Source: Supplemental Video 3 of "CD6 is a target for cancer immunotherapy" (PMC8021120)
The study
The authors culture human cancer cell lines with human blood lymphocytes, with or without UMCD6, a mouse antibody against human CD6, and follow cancer cell death and survival by live imaging.

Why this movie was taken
It is the prostate cancer version of the assay. LNCaP cells carry nuclear mKate2 (red; red objects are counted as surviving tumor cells). A caspase-3/7 reagent turns dying cells green. Three panels, left to right: LNCaP with PBMCs (blood mononuclear cells from a healthy donor) pretreated for 1 h with UMCD6; with PBMCs pretreated with control antibody anti-vWF, which does not bind lymphocytes or cancer cells; and LNCaP with caspase reagent only (no PBMCs or antibody). PBMCs are added about 4 h into the recording. Below, two plots build up over time: green count per image (left, linear axis) and red count per image (right, log2 axis). IncuCyte images, 10x objective, one scan every 0.5 h; a clock is printed on each panel. The scale bar value is not legible.

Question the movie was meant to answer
Does pretreating PBMCs with anti-CD6 change the death and survival of LNCaP cells, compared with control antibody and with cancer cells alone, and when?

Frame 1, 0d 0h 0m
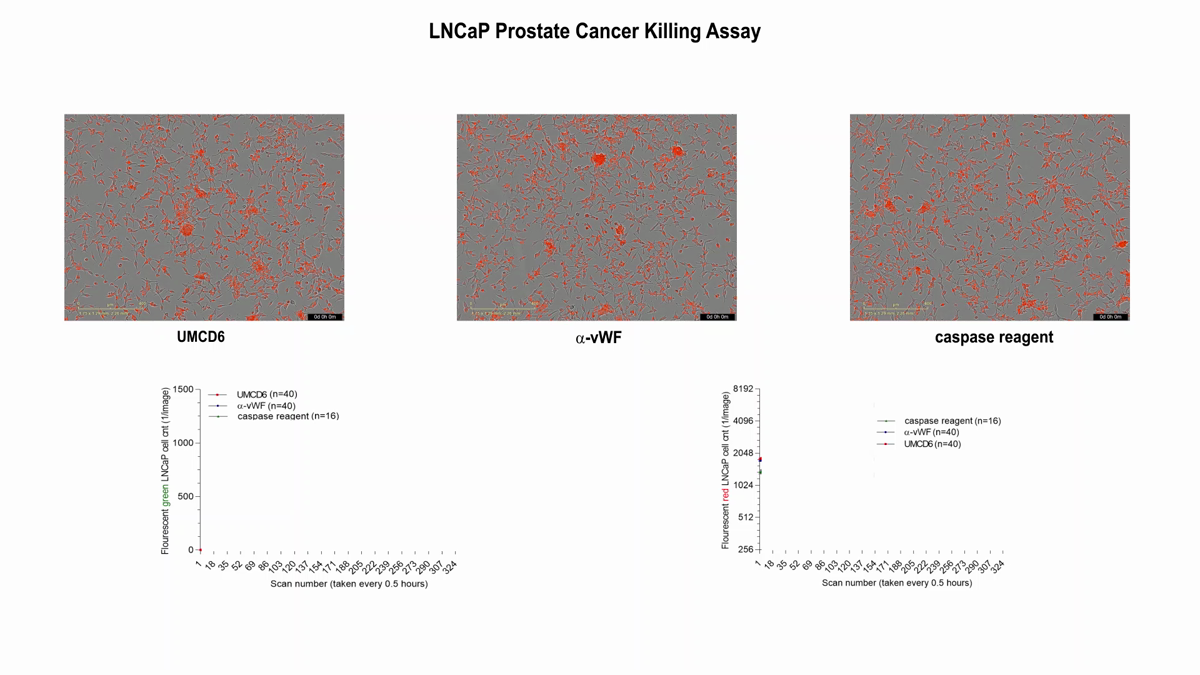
LNCaP prostate cancer cells are growing alone in all three wells, attached and spread as slender, spindle-shaped cells with some clusters and open space left to divide into. Their nuclear mKate2 marks cells that are still intact. No caspase-3/7 signal is evident and its plotted count sits near zero, so baseline apoptosis is very low.

The killers are still to be added: PBMCs, a mix of T cells, NK cells, B cells and monocytes. From other work, NK cells and cytotoxic T cells form contacts with targets and deliver perforin and granzymes or engage death receptors, which can activate caspase-3/7. CD6 sits on most T cells and about half of human NK cells (PMC13504316) and binds CD166 and CD318, proteins found on many carcinoma cells; it can restrain or support lymphocyte activation depending on context, and UMCD6 makes lymphocytes internalise it. The experiment asks whether that pretreatment changes killing, with anti-vWF controlling for antibody exposure and the PBMC-free well showing unopposed growth.

The two wells due to receive PBMCs start closely matched, near 1,800 mKate2-positive cells per image, whereas the reagent-only wells start lower, near 1,400. Comparisons with the latter should therefore rest on change from its own start.

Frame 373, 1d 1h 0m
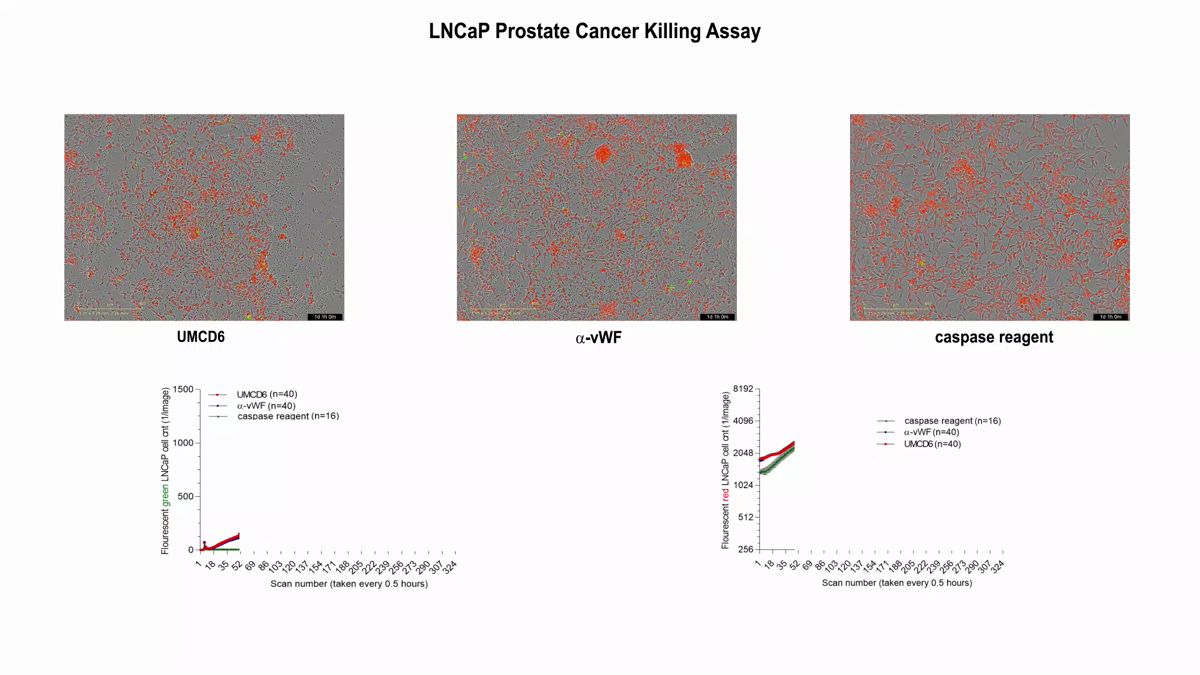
PBMCs have joined the LNCaP cells and begun to kill them, but division still outpaces death. The lymphocytes first appear between 2 and 3 h on the printed clock, as many small round cells between the LNCaP cells of both co-cultures. A brief caspase-3/7 blip coincides with their arrival and is probably a handling effect. The count then climbs steadily from roughly 9 h to about 115-145 per image by 1d 1h, about 22 h after addition, while cancer-only wells stay near zero, so this death depends on the PBMCs.

Co-cultured LNCaP growth slows sharply at about 7-13 h, before much caspase signal, then resumes close to the unopposed pace. mKate2-positive cells end up about 45% above their start with PBMCs and about 75% above it alone. The co-cultured cells also look shorter and rounder, whereas unopposed ones stay spindle-shaped. The PBMCs or their cytokines probably slow division or weaken adhesion at first, though handling and different starting densities could contribute.

UMCD6 and anti-vWF curves nearly overlap, so anti-CD6 has no clear effect yet. In the UMCD6 field, LNCaP cells vanish along one edge at the moment PBMCs appear, leaving a sparse patch with a compacted rim. That is too early for killing, and the averaged UMCD6 count does not fall, so cells were probably dislodged locally by the addition.

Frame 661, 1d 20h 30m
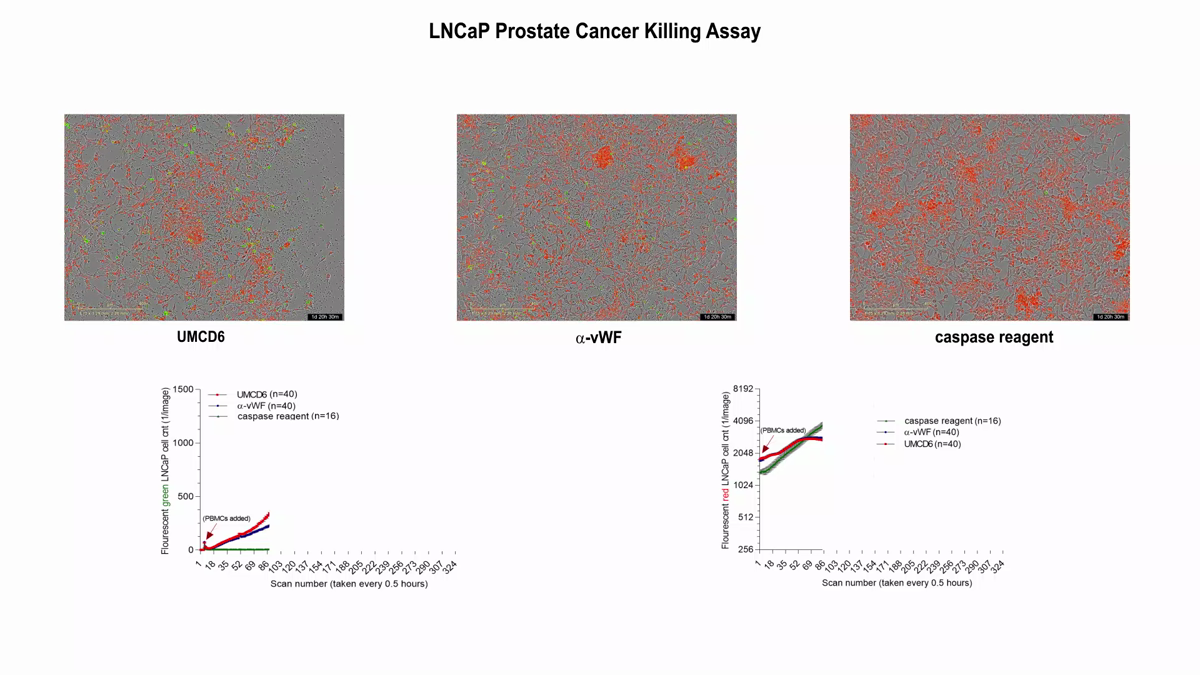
The lymphocytes now hold LNCaP growth at a standstill, and the UMCD6-treated population has begun to kill faster. By about 42 h after addition, the caspase-3/7 count is near 350 per image with UMCD6 and 230 with anti-vWF. The curves part at roughly 30 h on the clock and the gap keeps widening, while cancer-only wells stay near zero.

mKate2-positive cells level off in both co-cultures from about 34 h, near 2,800-2,900, and have just begun to dip, to about 2,700 with UMCD6 and 2,850 with anti-vWF. Unopposed cells climb to about 4,000 and fill their gaps, so crowding is an unlikely cause of the plateau and losses now roughly match division. The growth shortfall far exceeds the caspase-positive count, so dead cells may be fading or detaching, or cytokines may be slowing division. Co-cultured cells look elongated again, so the earlier rounding did not lead straight to death.

The delay fits gradual lymphocyte activation. In other work, UMCD6 clears CD6 from the lymphocyte surface within about 6 h, while changes in activating and inhibitory receptor proteins appear at 48-72 h (PMC10821976). Reprogramming after CD6 loss is therefore a plausible cause, though these frames do not show which lymphocytes respond.

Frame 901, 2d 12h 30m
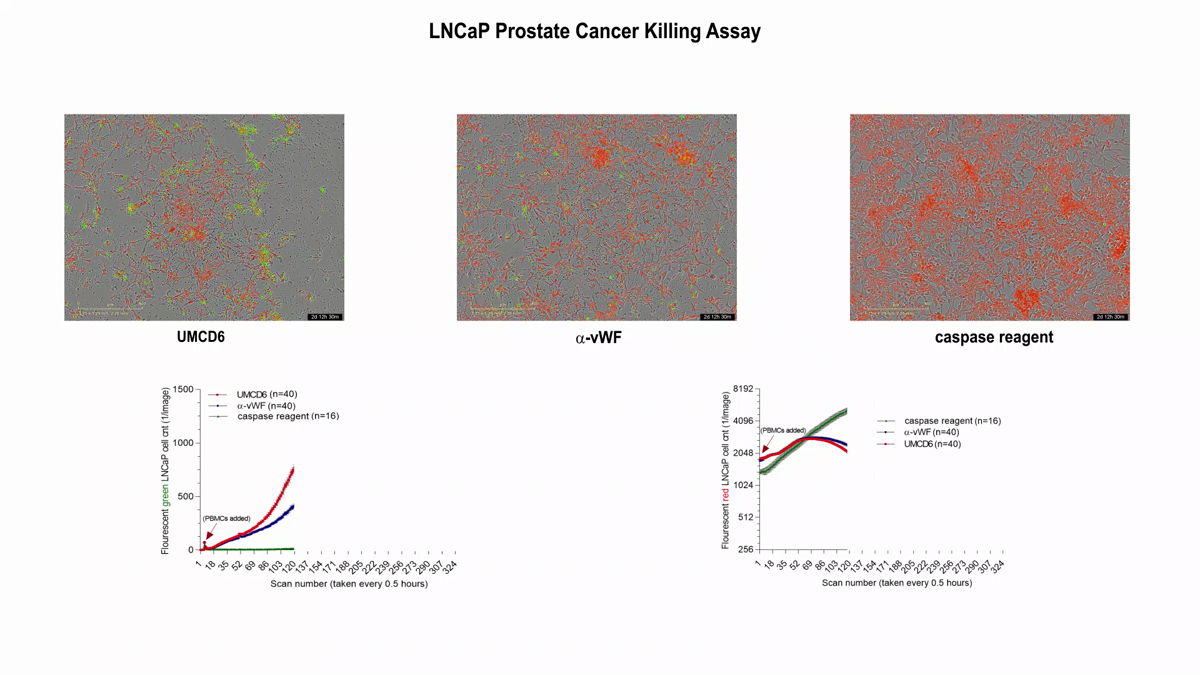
Killing now outpaces LNCaP division in both co-cultures, fastest with UMCD6-treated PBMCs. By about 58 h after addition, the caspase-3/7 count is near 750 per image with UMCD6 and 400 with anti-vWF; over these 16 h it rose more than twice as fast with UMCD6. The survivor counts now separate too: mKate2-positive cells fall to about 2,000 with UMCD6, but only to about 2,400 with anti-vWF. Cancer cells alone reach about 5,200 with hardly any caspase signal, so medium exhaustion or crowding is an unlikely cause.

In the UMCD6 well, dying cells gather in clumps, many bordering the sparse patch, while surviving LNCaP cells form thinner strands separated by wider gaps. Activated lymphocytes probably cluster and kill locally there, although dying cells could also retract together. The reagent can label dying lymphocytes as well, but the parallel mKate2 loss supports tumor killing. Anti-vWF shows the donor cells' unenhanced killing, which UMCD6 probably amplifies.

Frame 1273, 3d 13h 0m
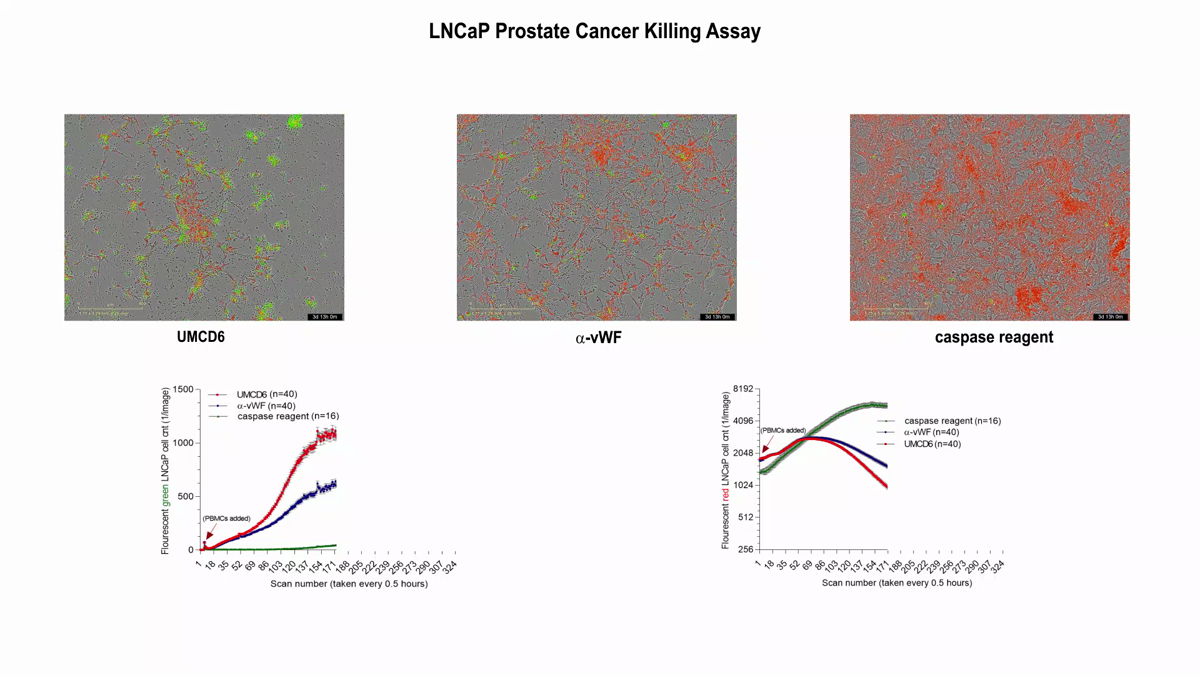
LNCaP cells are now being eliminated steadily in both co-cultures, fastest with UMCD6. By about 82 h after addition, mKate2-positive cells have roughly halved over the day with UMCD6, to about 1,000 per image, versus a fall of just over a third with anti-vWF, to about 1,550. The declines run nearly straight on the log axis, so a fairly constant fraction of the tumor is lost per hour, close to 3% with UMCD6 and under 2% with anti-vWF.

Caspase-3/7 counts slow, especially with UMCD6, levelling near 1,080 against about 610 with anti-vWF. Since survivors keep falling, killing has not stopped: fewer targets remain, and old corpses probably fade, detach or merge in counting. Dying cells in the UMCD6 field do gather into compact clumps, while survivors persist as thin strands around a central cluster.

Cancer cells alone plateau near 5,700 with a slight caspase rise, probably from crowding or nutrient depletion, so they no longer report unrestricted growth.

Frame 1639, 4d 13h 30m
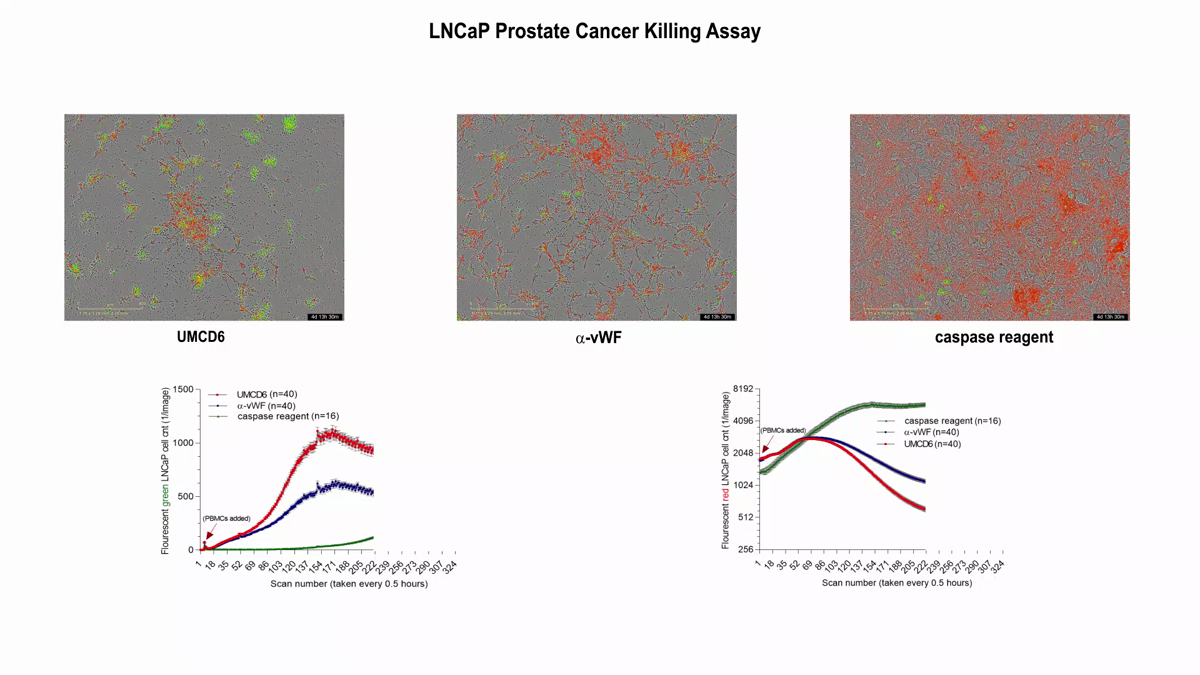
Killing continues in both co-cultures but is losing pace. By about 107 h after addition, mKate2-positive cells fall by roughly 40% with UMCD6, to about 600 per image, and by just under 30% with anti-vWF, to about 1,100. Both declines now bend toward flat on the log axis, so the constant fractional loss noted earlier did not last. The lymphocytes may be exhausted or dying, or the remaining LNCaP cells may be harder to kill; some survivors persist in a central cluster and thin strands in the UMCD6 field.

Caspase-3/7 counts peak and then drop, to about 930 with UMCD6 and 540 with anti-vWF. The clumps in the UMCD6 field shrink and dim, which supports corpses fading or breaking up faster than new deaths replace them.

Cancer cells alone hold near 5,700-5,800 while their caspase count rises to about 110. This is probably stress in a crowded, ageing culture, so some late co-culture death may also be PBMC-independent, but far too little to explain the UMCD6 difference.

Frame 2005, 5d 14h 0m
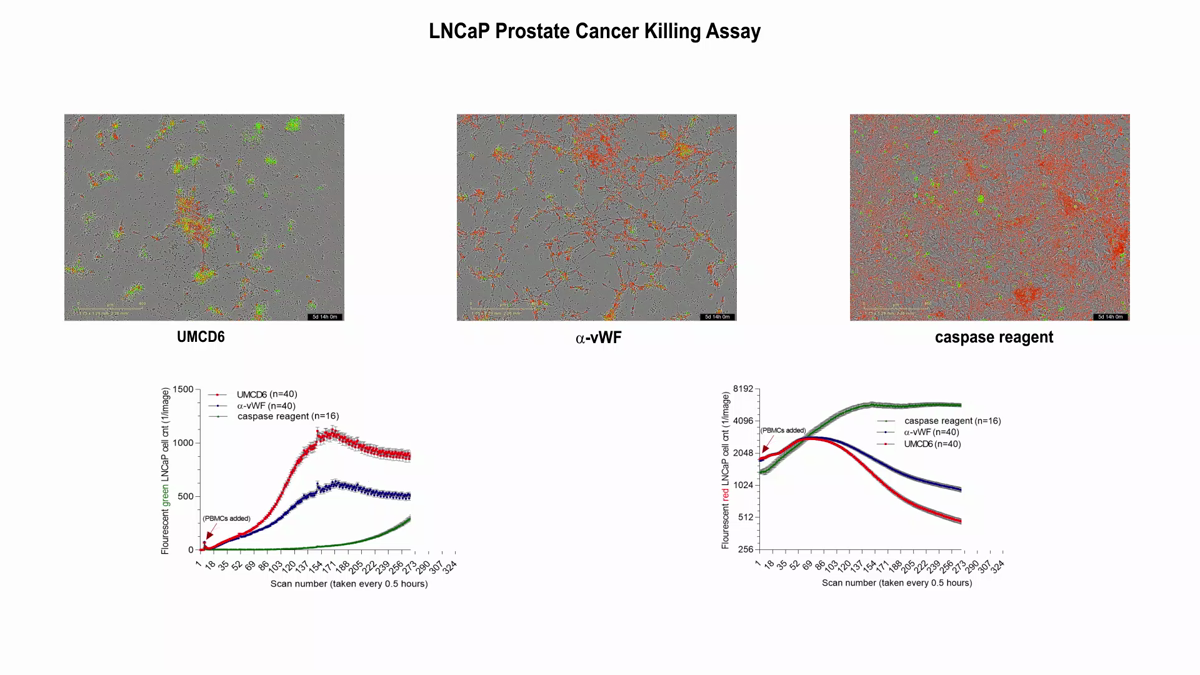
PBMC killing continues at a slower pace in both co-cultures, and UMCD6 keeps its lead. By about 131 h after addition, mKate2-positive cells have lost about a further quarter with UMCD6, to about 470 per image, and just over 15% with anti-vWF, to about 930. Both fractional losses are roughly half those of the previous day, but UMCD6 now leaves half as many survivors as the control.

The remaining LNCaP cells persist in a compact central cluster with sparse strands in the UMCD6 field, and in a connected network with thicker bundles in the control. Cells inside clusters may have been harder to reach, but the UMCD6 field's central cluster starts to turn caspase-positive from about 5d 6h, so any shelter there is failing.

Caspase-3/7 counts nearly level off, near 880 and 510, so new deaths probably almost balance fading corpses.

Cancer cells alone accelerate their own apoptosis, from about 110 to 300, with scattered caspase-positive cells in the crowded layer. mKate2 counts hold near 5,800, so residual division may replace losses, or dying cells may still be counted. Late caspase counts are therefore less specific to PBMC killing, and the cluster's death could share this culture stress.

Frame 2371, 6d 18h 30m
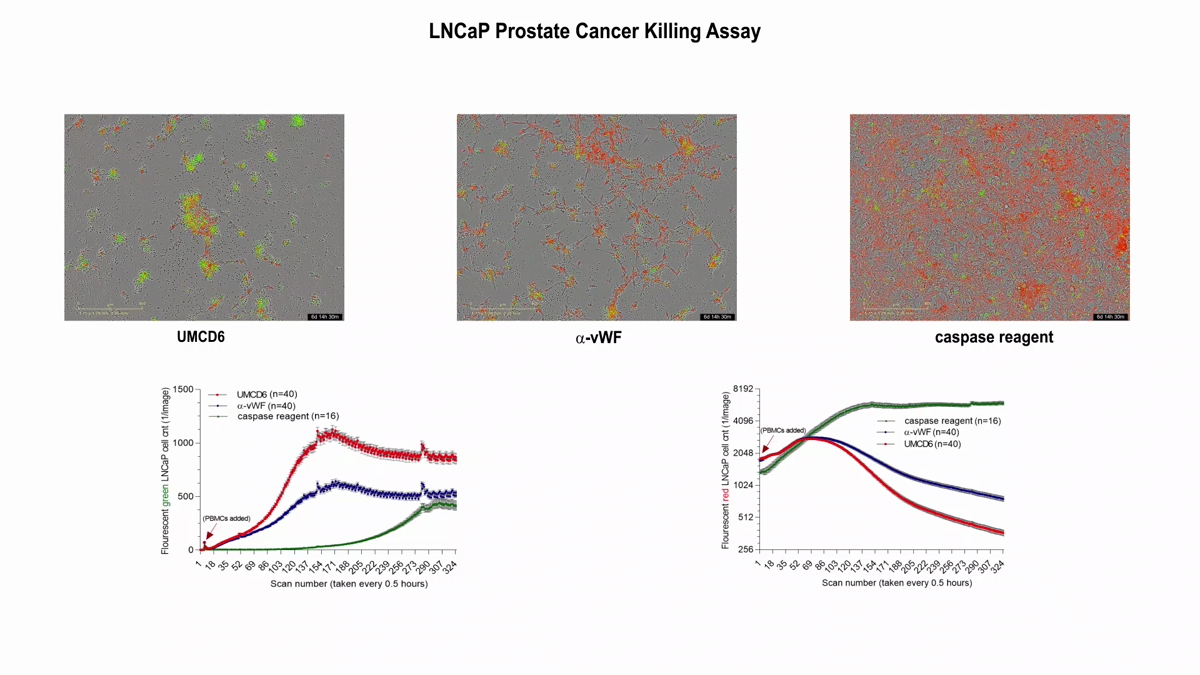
Both co-cultures keep losing LNCaP cells, and UMCD6-treated PBMCs now kill at an only slightly faster fractional rate. By 6d 14h 30m on the printed clock, about 156 h after addition, mKate2-positive cells have dropped by roughly a fifth in each, to about 380 per image with UMCD6 and 780 with anti-vWF. The losses run near 0.9% and 0.7% per hour, so the twofold gap was mostly built earlier.

In the UMCD6 field, the central cluster becomes largely caspase-3/7-positive, so clustering no longer protects those cells. Lymphocytes may have reached them, or the ageing culture may be killing them. The control network breaks into shorter strands with scattered dying clumps.

Caspase counts hold near 870 and 530, while cancer cells alone plateau near 420, probably from culture stress, with mKate2 still near 6,000. Late apoptosis counts therefore discriminate poorly; survival is clearer. A brief caspase jump at about 5d 20-22h appears in all three conditions, and cancer-only mKate2 steps up with it, so it is probably a handling or imaging effect.

Overall, anti-CD6 pretreatment enhances PBMC killing from about 30 h on the clock, with lasting effects on survival; which lymphocytes respond remains unresolved.

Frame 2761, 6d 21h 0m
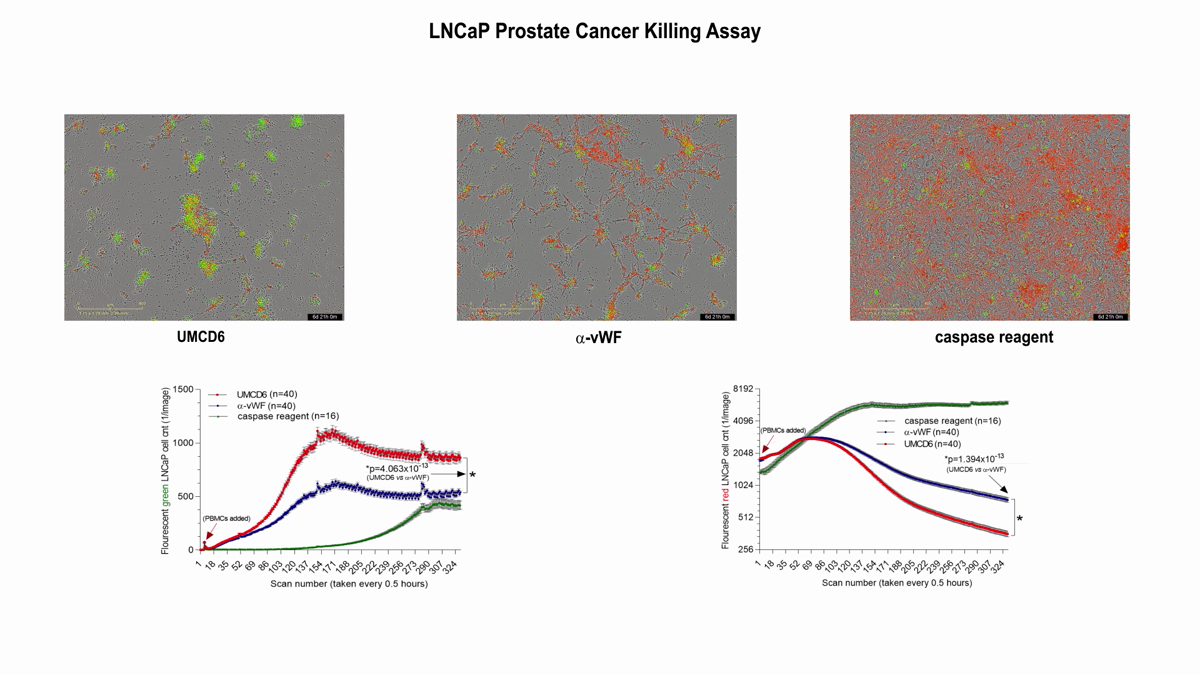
LNCaP survival barely changes over these last few hours, so the culture closes with killing slow but not clearly finished. At about 162 h after PBMC addition, mKate2-positive cells edge down to about 360 per image with UMCD6 and 750 with anti-vWF, roughly 20% and 40% of their starting numbers. Cancer cells alone stand more than fourfold above theirs. In both co-culture fields, the residual clusters and strands look essentially the same, and caspase-3/7 counts are flat.

The plots now mark UMCD6 against anti-vWF as different for both caspase-3/7 count (p about 4×10⁻¹³) and survival (p about 1×10⁻¹³). If the 40 measurements are repeat images or wells from the one donor, that shows a reproducible effect within this assay, not across donors. The persisting survival gap fits an early boost to lymphocyte killing after CD6 targeting, though the mechanism is not shown here.

